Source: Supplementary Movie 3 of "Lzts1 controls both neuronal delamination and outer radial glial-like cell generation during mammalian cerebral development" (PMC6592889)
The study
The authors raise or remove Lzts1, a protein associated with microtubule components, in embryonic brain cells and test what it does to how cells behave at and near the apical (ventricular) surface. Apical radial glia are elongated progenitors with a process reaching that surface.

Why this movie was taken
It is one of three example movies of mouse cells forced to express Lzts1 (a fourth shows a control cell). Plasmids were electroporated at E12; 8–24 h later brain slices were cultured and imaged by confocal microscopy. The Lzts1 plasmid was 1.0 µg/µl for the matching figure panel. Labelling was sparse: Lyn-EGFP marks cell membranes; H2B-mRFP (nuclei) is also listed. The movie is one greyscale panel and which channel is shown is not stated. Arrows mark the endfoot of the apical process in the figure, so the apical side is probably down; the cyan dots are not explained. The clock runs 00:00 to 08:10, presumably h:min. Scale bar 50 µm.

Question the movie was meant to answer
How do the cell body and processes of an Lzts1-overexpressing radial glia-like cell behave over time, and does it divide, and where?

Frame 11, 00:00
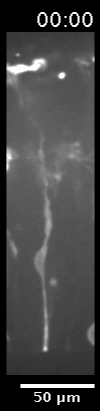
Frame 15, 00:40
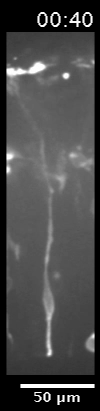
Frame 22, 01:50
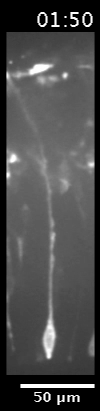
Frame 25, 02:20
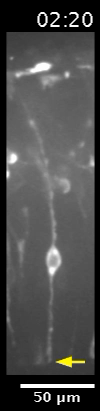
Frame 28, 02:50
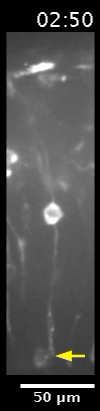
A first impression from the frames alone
Apical nuclear migration and mitotic-type somal translocation run back to back in one cell cycle. Seen: the soma travels to the surface, pauses there undivided until 02:10, then covers about 80 µm basally by 02:30, rounds, and shows two daughters by 03:10-03:20. Established: ventricular radial glia usually divide at the surface after apical migration, and mitotic somal translocation is typical of basal radial glia. Inference: one cell performs both programmes in sequence, so Lzts1 may not block G2 apical transport but may switch the cortex or cytoskeleton to translocation at or near mitotic entry. The basal soma position at division is partly what the experiment was looking for. The immediate ordering is the less expected part, and this is a single cell.

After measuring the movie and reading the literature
Brain progenitor visits surface, then leaps before dividing
In one filmed mouse brain progenitor forced to make Lzts1, the cell body moved to the ventricle, waited about an hour, then shot about 85 µm away and divided there; the source paper already shows and counts this as its "Type C" behaviour.

A radial glial progenitor normally brings its nucleus to the ventricle before mitosis and divides there. The one mouse progenitor filmed here, forced to express Lzts1, does the first half and not the second. Its soma is at the ventricular surface from about 01:10 to 02:10, undivided. It is 54 µm away at 02:20, 81.5 µm at 02:30 and 87 µm at 02:40, where it stops and rounds. Daughters appear at 03:10. Landmarks shifted under 3 px and no frame is repeated, so drift and editing do not explain it. The thin apical process remains through division, which weighs against simple recoil.

What cannot be tested comes first: no chromatin is visible, so G2 and M phase are inferred, and no inhibitor was applied to this kind of jump. The soma is still tapered after its first 54 µm, so the start could be late G2, prophase or early M phase.

The other movies, one cell each, bracket the event. The control parks for about 45 min, shifts back only 6-7 µm, returns, rounds and divides at the surface. A second Lzts1 cell, its apical process already withdrawn, travels about 47 µm in 30 min while widening, then divides. It is slower, peaking near 2.1 µm/min, so the two jumps may not be identical. The third retracts without dividing. In 2 of 2 jumping cells, movement accompanies widening; that is too few for a rule.

Counts in the paper limit the causal claim. Surface visit followed by a jump occurs in 0 of 63 controls, but only about 14% of 94 Lzts1 cells, with about half behaving normally, and about 7% of 75 at double dose. Another quarter leave the surface before dividing. So Lzts1 permits this sequence without reliably causing it, and apical transport is spared only in a subset.

The phenomenon is not new. The paper shows this very cell in Fig. 6c as 'Type C', gives the same order and interpretation, and draws it again in Supplementary Fig. 16 beside a ferret and human precedent. It proposes actomyosin as motor, with blebbistatin data for translocation in the subventricular zone. A later review repeats the precedent. The first reader's hypothesis is essentially the authors'.

One small detail remains. The paper's ~58 µm in 20 min matches its panels at 2:00 and 2:20; the unprinted 02:10 frame shows the soma still at the surface. The rate was at least 5.4 µm/min, about double, in this one cell. One-minute imaging with a nuclear-envelope marker would settle whether the leap precedes mitosis.

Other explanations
1. Onset in late G2, before rounding or envelope breakdown. For: tapered, 11.6 µm wide after 54 µm of travel. Against: 10 min sampling, no marker. About 40%, as a refinement within the favoured account; unresolved. 
2. Ordinary basal interkinetic migration (G1/S). Against: no preceding division, rounding on arrival, daughters within an hour. About 3%. 
3. Elastic release after endfoot detachment. For: Lzts1 constricts endfeet and lowers N-cadherin (Fig. 7); junction state is not visible here. Against: thin process persists through division and visibly lifts only about 04:10 (a check and opening sheets). About 8%. 
4. Drift, splice or a different cell entering focus. Against: landmarks under 3 px, distinct consecutive frames, one continuous process, no second soma. About 2%. 
5. Slice or overexpression stress: bears on physiology, not on whether it happened. Against as sole cause: 0/63 electroporated controls. No stress test available. 
6. The surface visit also includes small normal basal shifts: the control soma moves back about 6-7 µm at 01:45-01:50, then returns before rounding. Too small by about tenfold to account for the jump, but it shows 'no basal movement in control' would be too strong.

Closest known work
Nearest, opened: PMC6592889 (source): same cell, sequence and interpretation. Left as new: only the frame-by-frame speed (5.4 µm/min or more against about 2.9 from the paper's figures). 
PMC7892903 (review, opened in part): MST from the apical surface is a rare pattern in human and ferret oRG generation (citing Gertz 2014); MST needs Rho-ROCK-myosin II. Same behaviour, other species, unforced. 
PMC6710321 (review, opened in part): contrasts dynein/Lis1-driven apical migration with myosin II/ROCK MST; does not, in the passages read, show both in one cell. 
PMC4897765 (opened in part): ferret aRGC divides apically and yields a bRGC; no jump before division in the passages read. 
Not read: Gertz 2014 (not found), Ostrem 2014 PMC4127493, Ostrem 2017 PMC5638645. The ferret/human precedent therefore rests on secondary citation.

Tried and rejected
Peak-brightness tracking locked onto the scale bar and neighbouring cells and was replaced by soma width along the process, checked by eye. Component lengths after frame 26 were contaminated and not used. The first Movie 2 tracking merged with a neighbour and failed at frame 49; it was rerun with a window following the cell, which changed the Type B distance to about 47 µm in 30 min. Drift, repeated frames and focus swap tested and rejected. Control frames 35-39 in a check lock onto the bright endfoot and were ignored. Not possible: nuclear envelope breakdown, centrosome position, inhibitor effect on Type C, more than one Type C cell.

